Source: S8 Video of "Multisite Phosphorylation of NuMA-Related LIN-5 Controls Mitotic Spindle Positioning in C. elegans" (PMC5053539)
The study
LIN-5 (related to mammalian NuMA) belongs to a cortical complex that, with dynein, generates pulling forces on spindle microtubules. The authors change individual phosphorylated residues of LIN-5 by genome editing and test what this does to spindle behaviour in early embryos.

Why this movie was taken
It is a representative spindle-severing experiment, used to assess cortical pulling forces. A one-cell embryo carries lin-5[T168D,T181D], in which two threonines are replaced by potentially phosphomimetic aspartic acid. The mutation was kept over an egfp::lin-5 allele, which was knocked down by feeding egfp RNAi. GFP-β-tubulin (grey) marks microtubules. A pulsed UV laser cuts the spindle midzone at anaphase onset. Single panel, spinning disk confocal, 100x objective, 20°C; anterior to the left; one frame every 0.5 s, 49 frames. No clock or scale bar is visible in the supplied frames, and the exact frame of the cut is not stated.

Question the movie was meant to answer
When the spindle is cut in an embryo with this altered LIN-5, how do the anterior and posterior spindle poles move, if at all, and how fast?

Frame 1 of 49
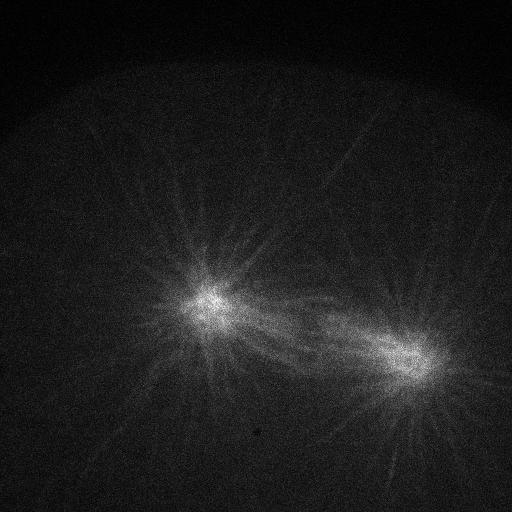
This one-cell embryo has a mitotic spindle strung between two centrosomes, each sending astral microtubules toward the cortex. In normal embryos, Gα and GPR-1/2 anchor LIN-5 at the membrane, and LIN-5 recruits dynein. Dynein holds the ends of astral microtubules and, as it walks toward the minus end and the microtubules shorten, pulls each centrosome outward. The pull is normally stronger at the posterior, so the spindle shifts that way and the first division is unequal. The spindle between the poles resists this tension, so cutting it lets each pole move at a speed that reflects the net pull on it, against cytoplasmic drag. With egfp::lin-5 knocked down, most of the remaining LIN-5 should carry the two aspartates, so pole speeds will test how well this form supports pulling.

Here the spindle still looks mechanically joined: GFP-β-tubulin marks two focused poles, with fibres converging from both half-spindles and some bundles running along the edges of the middle. The dimmer central zone probably holds the chromosomes, which exclude tubulin, fitting a stage around anaphase onset, although a cut just made cannot be ruled out. Astral microtubules radiate from both poles, some far toward the cortex, so the tracks for pulling are present. The spindle lies oblique to the long axis, its posterior pole off to one side. One frame cannot show force.

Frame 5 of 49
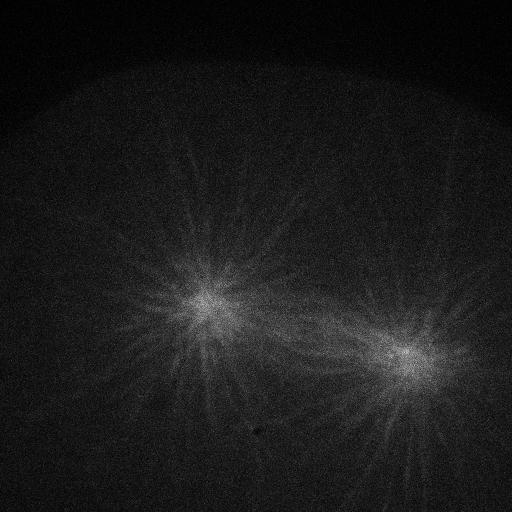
The two half-spindles stay joined, and the centrosomes separate only very slowly, so these 2 s give no evidence yet of unopposed cortical pulling. From frame 1 to frame 4 the pole spacing grows by about 1%, which would fit slow elongation of an intact spindle. The asters barely change: even individual long astral microtubules keep their paths, as expected when growth of roughly 1 µm/s, known from other work, adds little in 1.5 s.

At frame 5, tubulin dims by about a quarter at both poles, the half-spindle bundles lose definition, and a different set of astral microtubules appears around both centrosomes. The cytoplasm keeps its brightness and the midzone hardly dims, so neither lost exposure nor a local cut explains this, and dynamic instability is unlikely to replace so many fibres in 0.5 s. The optical section has most likely moved off the spindle's mid-plane, so the dimming cannot be read as depolymerization. Fibres still span the midzone with no gap, so the spindle still bears any pull exerted through the altered LIN-5.

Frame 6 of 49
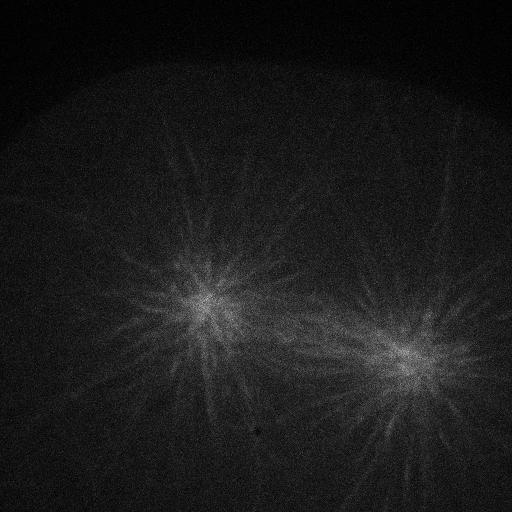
The spindle's mechanical link is unchanged, and both centrosomes stay where they were to within the uncertainty of locating such diffuse poles. Single fibres from the posterior half-spindle now stand out as they fan toward the middle and fade out, but the tubulin signal between the half-spindles is nearly the same as at frame 5 and no local gap opens. Nothing therefore suggests that the midzone has been cut.

Both asters look crisper and many of the same astral microtubules persist from frame 5, while the poles themselves are dimmer and the cytoplasm is not. This fits an optical section lying further from the centrosomes, where single astral fibres are seen with less haze, better than any loss of microtubules. Dynein held by the altered LIN-5 therefore still has tracks to pull on, but the joined spindle hides how strongly it pulls.

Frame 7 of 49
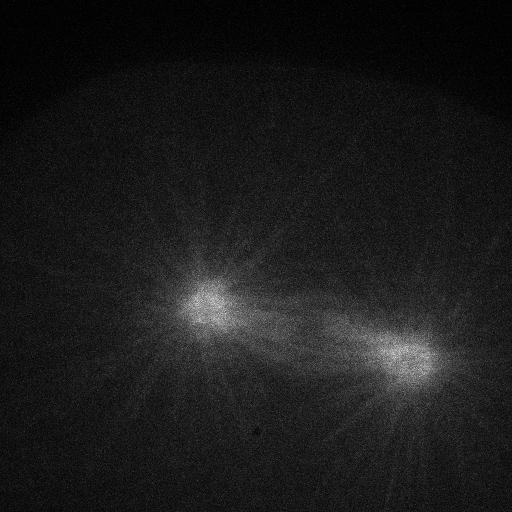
The centrosomes are still not separating, so this 0.5 s shows no release of the spindle to cortical pulling. Both poles stay where they were to within locating error.

Tubulin is again bright at both centrosomes, and the half-spindles regain diffuse fibres on either side of the middle, while many sharp astral microtubules fade around both asters. Microtubule turnover is unlikely to strengthen the spindle and thin both asters together in half a second, so the optical section has probably moved back toward the spindle.

A dim oblique band again separates the half-spindles. It lies where the dimmer central zone lay in frames 1–4 and is no darker, and tubulin continues alongside it, so it is probably the tubulin-excluding chromosomes rather than a laser lesion. With the spindle joined, the strength of LIN-5-dependent pulling cannot be judged yet.

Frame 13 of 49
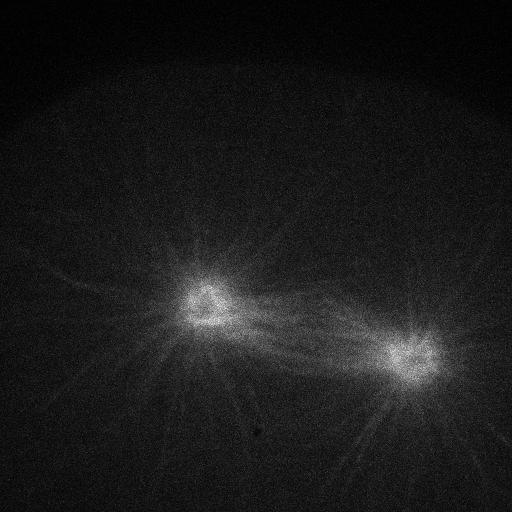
The spindle is still holding its two poles together, and over these 3 s there is no recoil. Between frames 8 and 13 the pole spacing grows by only about 2%, with the posterior centrosome moving about twice as far as the anterior one. Such slow lengthening fits ordinary elongation of a joined spindle around anaphase onset. Tubulin bundles run between the half-spindles, most clearly along the spindle's edge by frame 13, and no empty gap opens; the dimmer middle still fits tubulin-poor chromosomes among the fibres.

From frame 8 both centrosomes appear as tubulin-rich rims around a dimmer core, probably pericentriolar material nucleating microtubules around the centrioles. They appear within 0.5 s, with a small apparent shift of both poles, so a sharper focus on the centrosomes is more likely than remodelling.

Several long astral microtubules persist at both poles, one of them curved on the anterior side. Tracks for dynein remain, but with the spindle intact, slow poles do not mean weak LIN-5-dependent pulling.

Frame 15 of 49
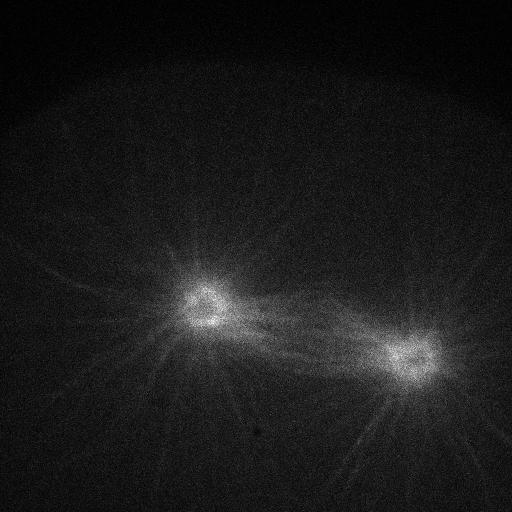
The spindle still holds its two poles together, and this further second brings no recoil: both centrosomes edge outward by a fraction of a percent of their spacing, continuing the slow lengthening seen since frame 8. Half-spindle fibres still reach into the middle from both sides, and a continuous bundle along one spindle edge keeps linking them. The middle keeps its tubulin signal and no gap opens, so a cut is not evident. The tubulin-poor region still fits chromosomes lying among the fibres.

Long astral microtubules keep their paths at both poles, including the curved one on the anterior side. Its bend could come from compression against the cortex or from cytoplasmic flow, and does not by itself show dynein pulling. Any pull through the altered LIN-5 would still be balanced by the joined spindle, so the slow change in pole spacing says nothing yet about its strength.

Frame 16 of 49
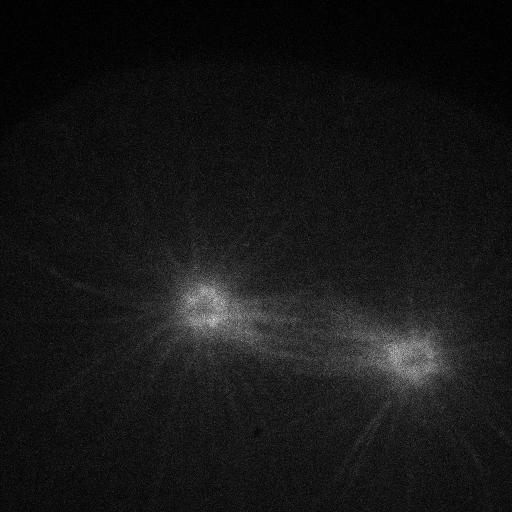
The centrosomes have not moved measurably in this 0.5 s, so the spindle shows no release to cortical pulling. Tubulin signal drops almost everywhere at once: at both centrosomal rims, along the spindle, in the asters and in the cytoplasm. Depolymerization should return tubulin to the cytoplasm, not dim it too, and the surviving astral microtubules, including the curved anterior one and the pair below the posterior pole, keep their paths. A brief loss of exposure or signal is therefore more likely than microtubule loss, and unlike at frame 5, the set of visible fibres is not replaced.

The midzone fibres are fainter, but the bundle along the spindle edge can still be traced between the half-spindles and no local gap opens. The dimming could accompany the laser pulses, but this is a guess. If the cut has just begun, the poles may not yet have had time to respond, so the altered LIN-5's pulling strength remains untested; sustained outward movement in the next frames would be the sign of severing.

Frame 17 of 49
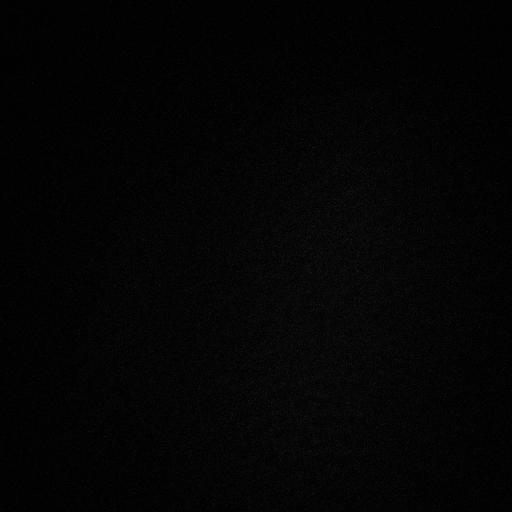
The spindle cannot be followed in this frame: the GFP-β-tubulin signal is lost from both centrosomes, the half-spindles, the asters and the cytoplasm within 0.5 s. No cellular process would do this. Even complete microtubule disassembly would leave fluorescent tubulin dimers in the cytoplasm, and photobleaching by a focused laser would start locally. The excitation light was most likely blocked, and the partial drop at frame 16 now looks like the beginning of the same interruption.

Imaging is interrupted in the same way around the cut in the study's control movie, so this is the best candidate so far for the severing of the midzone, though the frame shows neither lesion nor recoil. Only a faint, structureless glow remains, and it cannot be assigned to microtubules.

The joined spindle and pole positions of frames 15 and 16 therefore serve as the baseline. If the midzone has been cut when signal returns, the outward displacement of each centrosome from this baseline will report the net result of any pulling during the dark interval, although its time course cannot be followed.

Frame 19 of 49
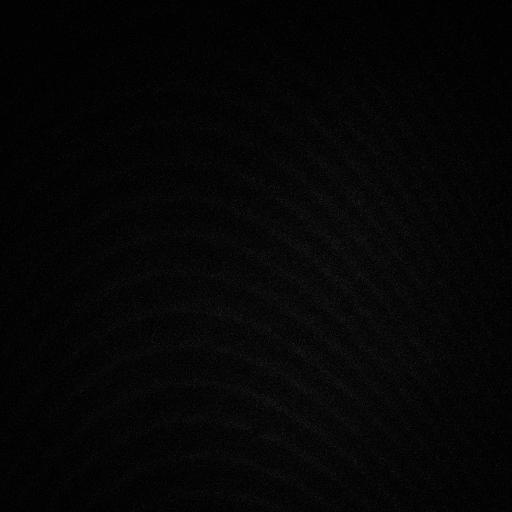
The spindle remains hidden for this further second, so neither its severing nor any pole movement can be followed. The broad parallel arcs that appear at frame 18, and run in a different direction at frame 19, are not microtubules: they cross the whole field without converging on either centrosome, and no aster could reorganize like this in 0.5 s. They are more likely the pinhole pattern of the spinning disk, frozen by very brief flashes of light.

Pulses from the UV laser would produce such flashes, which strengthens the guess that the midzone is being cut about now, though the lesion itself is not visible. If so, the poles may already be starting to separate under pull through the altered LIN-5, while these frames record none of it. When the GFP-β-tubulin signal returns, its first frame can show displacement since frames 15 and 16, but a speed will need the steps that follow, because the time of release is uncertain.

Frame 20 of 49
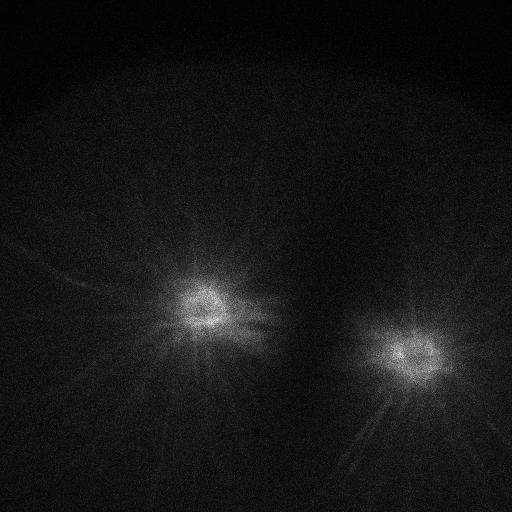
The spindle has very probably been severed while it was hidden. GFP-β-tubulin is visible again, and the edge bundle that joined the half-spindles at frames 15 and 16 is gone. The anterior half-spindle now ends in short, blunt bundles, and a broad tubulin-poor gap separates it from the posterior half.

No large recoil happened in the dark. The centrosomes lie only about 2% farther apart than at frame 16, with slightly more movement at the posterior pole, an average near 1% per second. In the study's control movie the spacing grows by about 13% across the equivalent 2.5 s. Net pulling through the altered LIN-5 therefore already looks weak, if the cut is complete.

The dark zone also reaches into the cytoplasm beside the spindle, so the laser probably bleached GFP there too. Bleached but intact microtubules could look like a gap, yet would still hold the poles together. Both centrosomes keep their rims and asters, and the curved anterior fibre and the paired fibres at the posterior pole survive, so the damage is local and dynein still has tracks.

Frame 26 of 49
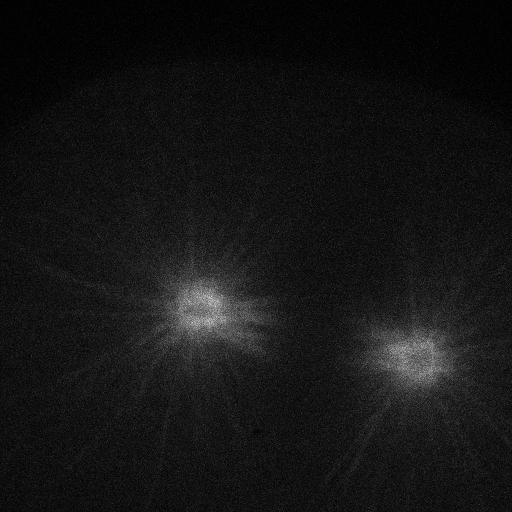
The severed-looking spindle is not springing apart. Over 3 s the spacing between the centrosomes grows steadily by about 2.6%, shared almost equally by the anterior and posterior poles, with no fast initial recoil. In the study's control movie the same 3 s after the signal returns widens the spacing by about a third, so separation here is roughly ten times slower.

The anterior bundles keep their blunt ends and no fibre rebridges the gap, while the dark zone in the neighbouring cytoplasm becomes less distinct. Unbleached tubulin is probably diffusing in there, whereas the midzone microtubules remain cut or bleached.

Both asters persist, including the long fibres at the posterior pole, so loss of tracks is an unlikely reason for the slow movement. If the cut is complete, net pulling through the altered LIN-5 looks weak. Recoil during the dark interval does not explain it, because the poles had separated little when signal returned, but bleached and intact microtubules could still hold them.

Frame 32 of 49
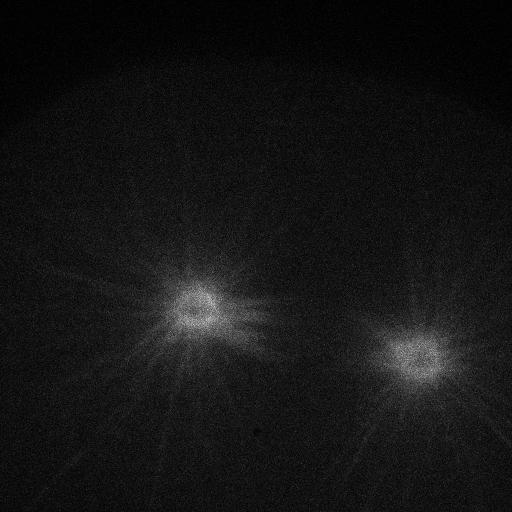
The two half-spindles are now drifting apart slowly, which makes a real cut more likely but still shows no recoil. Over these 3 s the distance between the centrosomes grows by roughly 3%, mostly in small steps with no fast phase. The anterior pole moves outward perhaps slightly more than the posterior one, but the difference is too small to claim. Assuming a typical spindle length of 12–14 µm, that is only about 0.1–0.15 µm/s in total, nearer to ordinary anaphase elongation than to normal post-cut speeds. Net outward pulling through the altered LIN-5 therefore looks weak, unless some midzone microtubules still hold the poles.

The anterior bundles lose their blunt ends: by frames 30–32 faint fibres, clearest along the lower edge, taper further into the gap. This probably reflects microtubule regrowth, though unbleached tubulin incorporating there could look the same. No clear bridge forms. Both asters persist, so dynein still has tracks.

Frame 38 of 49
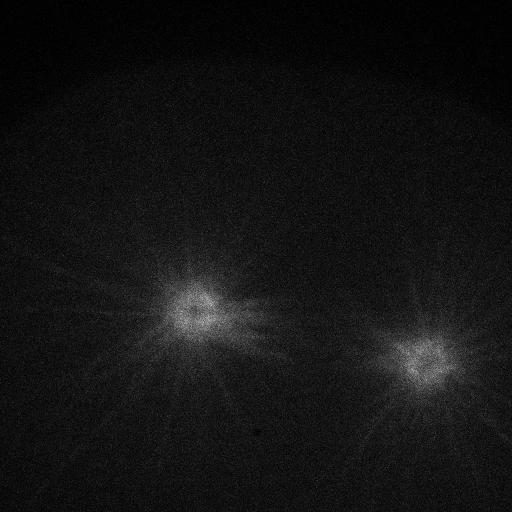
The half-spindles keep separating slowly, and now it is mainly the posterior centrosome that moves. Over these 3 s it shifts outward in small, fairly even steps while the anterior one holds its place within locating error, so pole spacing grows by about 4%, or roughly 0.15–0.2 µm/s on the same assumed spindle length. The slight anterior lead suggested in the last note is not sustained. A stronger posterior pull would fit normal polarity, where GPR-1/2 and LIN-5 activity is higher there, but at this speed ordinary anaphase movement could contribute. This late creep is not the initial recoil that severing measures, and it still points to weak net pulling through the altered LIN-5.

A thin fibre along the lower edge of the anterior half-spindle reaches a little further into the gap by frames 37–38, probably regrowth, yet no clear bridge forms. Both asters keep long microtubules, so loss of tracks remains an unlikely cause. Residual links too faint to see could still restrain the poles.

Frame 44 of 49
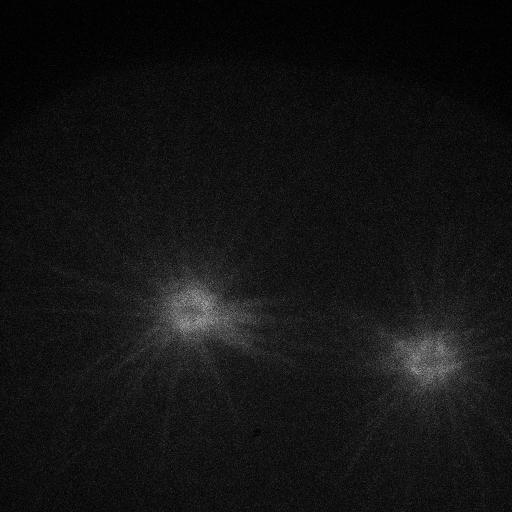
The half-spindles continue their slow separation without any late acceleration, so net pulling through the altered LIN-5 still appears weak. Over these 3 s the pole spacing grows by only about 2–3%, or roughly 0.1 µm/s on the same assumed spindle length. Both centrosomes end slightly farther out, by similar amounts, so the posterior lead of the last note is not sustained. Since the cut interval, separation has stayed near this low rate for about 12 s, more like ordinary anaphase movement than released recoil.

A faint fibre now reaches into the gap from one edge of the posterior half-spindle, clearest at frames 42–43, while the anterior edge fibre persists. Regrowth from both sides is possible, though an astral microtubule passing through focus could look the same. No clear bridge forms. Long astral microtubules remain at both poles, so a lack of tracks is an unlikely cause. The weakness could lie in how the altered LIN-5 engages dynein or in low LIN-5 levels, unless unseen links restrain the poles; nothing in the movie marks LIN-5 or dynein, so it cannot tell these apart.

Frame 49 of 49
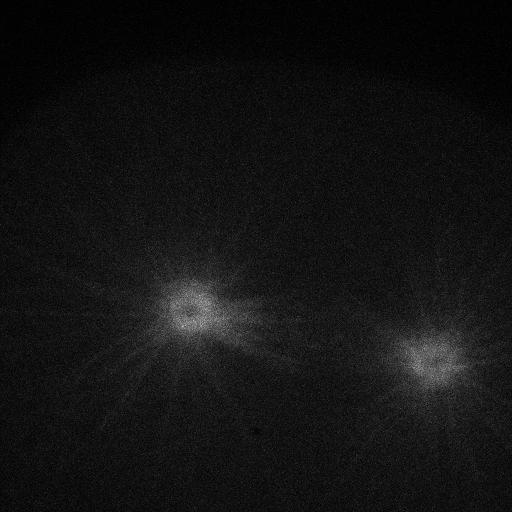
The severed half-spindles end the movie still separating slowly, and the movement comes almost entirely from the posterior centrosome. Over these 2.5 s it edges outward while the anterior one stays within locating error, so spacing grows by about 2%. Over the whole time since signal returned the posterior pole has moved about 1.7 times as far as the anterior one, which fits normal polarity, but ordinary anaphase elongation could contribute.

No clear bridge has formed. The anterior edge fibre persists, while the faint one from the posterior half is hardly visible by frame 49.

Since signal returned, the poles have separated by roughly 15% in about 14 s, or 0.1–0.15 µm/s on the assumed spindle length, with no fast phase. Both asters survive, so altered LIN-5 probably supports only weak net pulling. Unseen links or simply low LIN-5 levels remain possible, and one embryo cannot show whether the aspartates truly mimic phosphorylation.

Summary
This one-cell embryo balances outward pulls on its two asters against the spindle linking them. In normal embryos, cortical Gα–GPR-1/2–LIN-5 complexes hold dynein, which pulls on astral microtubules. From 0 to 7.5 s (frames 1–16), GFP-β-tubulin shows joined half-spindles. The spindle lengthens only slowly, by about 0.7% per second in frames 8–16, while the changes in brightness and sharpness at frames 5–8 reflect focus. The signal then disappears (8–9 s, frames 17–19), most likely while the UV laser fires.

When it returns at 9.5 s (frame 20), the midzone bundles are gone and a tubulin-poor gap separates the half-spindles. Both asters survive. The centrosomes then creep apart by about 15% until 24 s (frame 49), without a fast phase. A few fibres reach into the gap, mainly from the anterior side, but no clear bridge forms. The severed poles therefore seem to feel only weak net pulling, although their astral microtubules, dynein's tracks, remain.

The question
Both poles move outward, slowly, after the probable cut (frames 20–49). Their combined separation is about 1% of the spacing per second, or 0.1–0.15 µm/s assuming a 12–14 µm spindle, little faster than before the cut. The posterior pole moves about 1.7 times as far as the anterior one, but its lead is intermittent. In the study's control movie (S2) the spacing grows about 10% per second in the first 6 s after signal returns, so this embryo is roughly ten times slower. The matched serine-substitution embryo (T168S,T181S, S9) recoils about as fast as the control, whereas the alanine embryo (S7) is also slow, at about 2% per second. In other work, loss of Gα, GPR-1/2 or LIN-5 likewise abolishes significant pole movement after severing [PMC6214656].

A recoil missed in the dark is ruled out: spacing grew by only about 2% from frame 16 to frame 20. Weak pulling with this LIN-5 is the best reading, but residual links, low LIN-5 levels, the lack of a scale bar and one embryo per genotype prevent a firm conclusion.

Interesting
1. The posterior pole hardly swings sideways: it stays within about 1% of the spindle length before the cut and about 2% after it. In the control movie the posterior pole sweeps sideways by about 10% of the spindle length in the 5.5 s before its cut. This could be a second sign of weak force. Confidence is moderate, because the movies are short and start at slightly different stages. Tracking uncut mutant and control embryos through anaphase would test it.

2. The anterior half-spindle keeps distinct bundles after the cut, and they reach somewhat farther than the more diffuse posterior stump (frames 20, 32 and 49). In the control movie the posterior stump is the longer one, so the side probably reflects where the laser hit rather than the mutation. Cuts at measured positions, with histone and EBP-2 markers, would test this.

3. Both centrosomes stay compact, with rounded tubulin rims, through frame 49. This cannot be taken as an effect of weak pulling, because the fast-moving control centrosomes also keep their rims about 10 s after the cut. Pulling forces help disperse pericentriolar material later, at mitotic exit [PMC5829501], so following SPD-5 into telophase in mutant, control and *gpr-1/2(RNAi)* embryos would be the test.

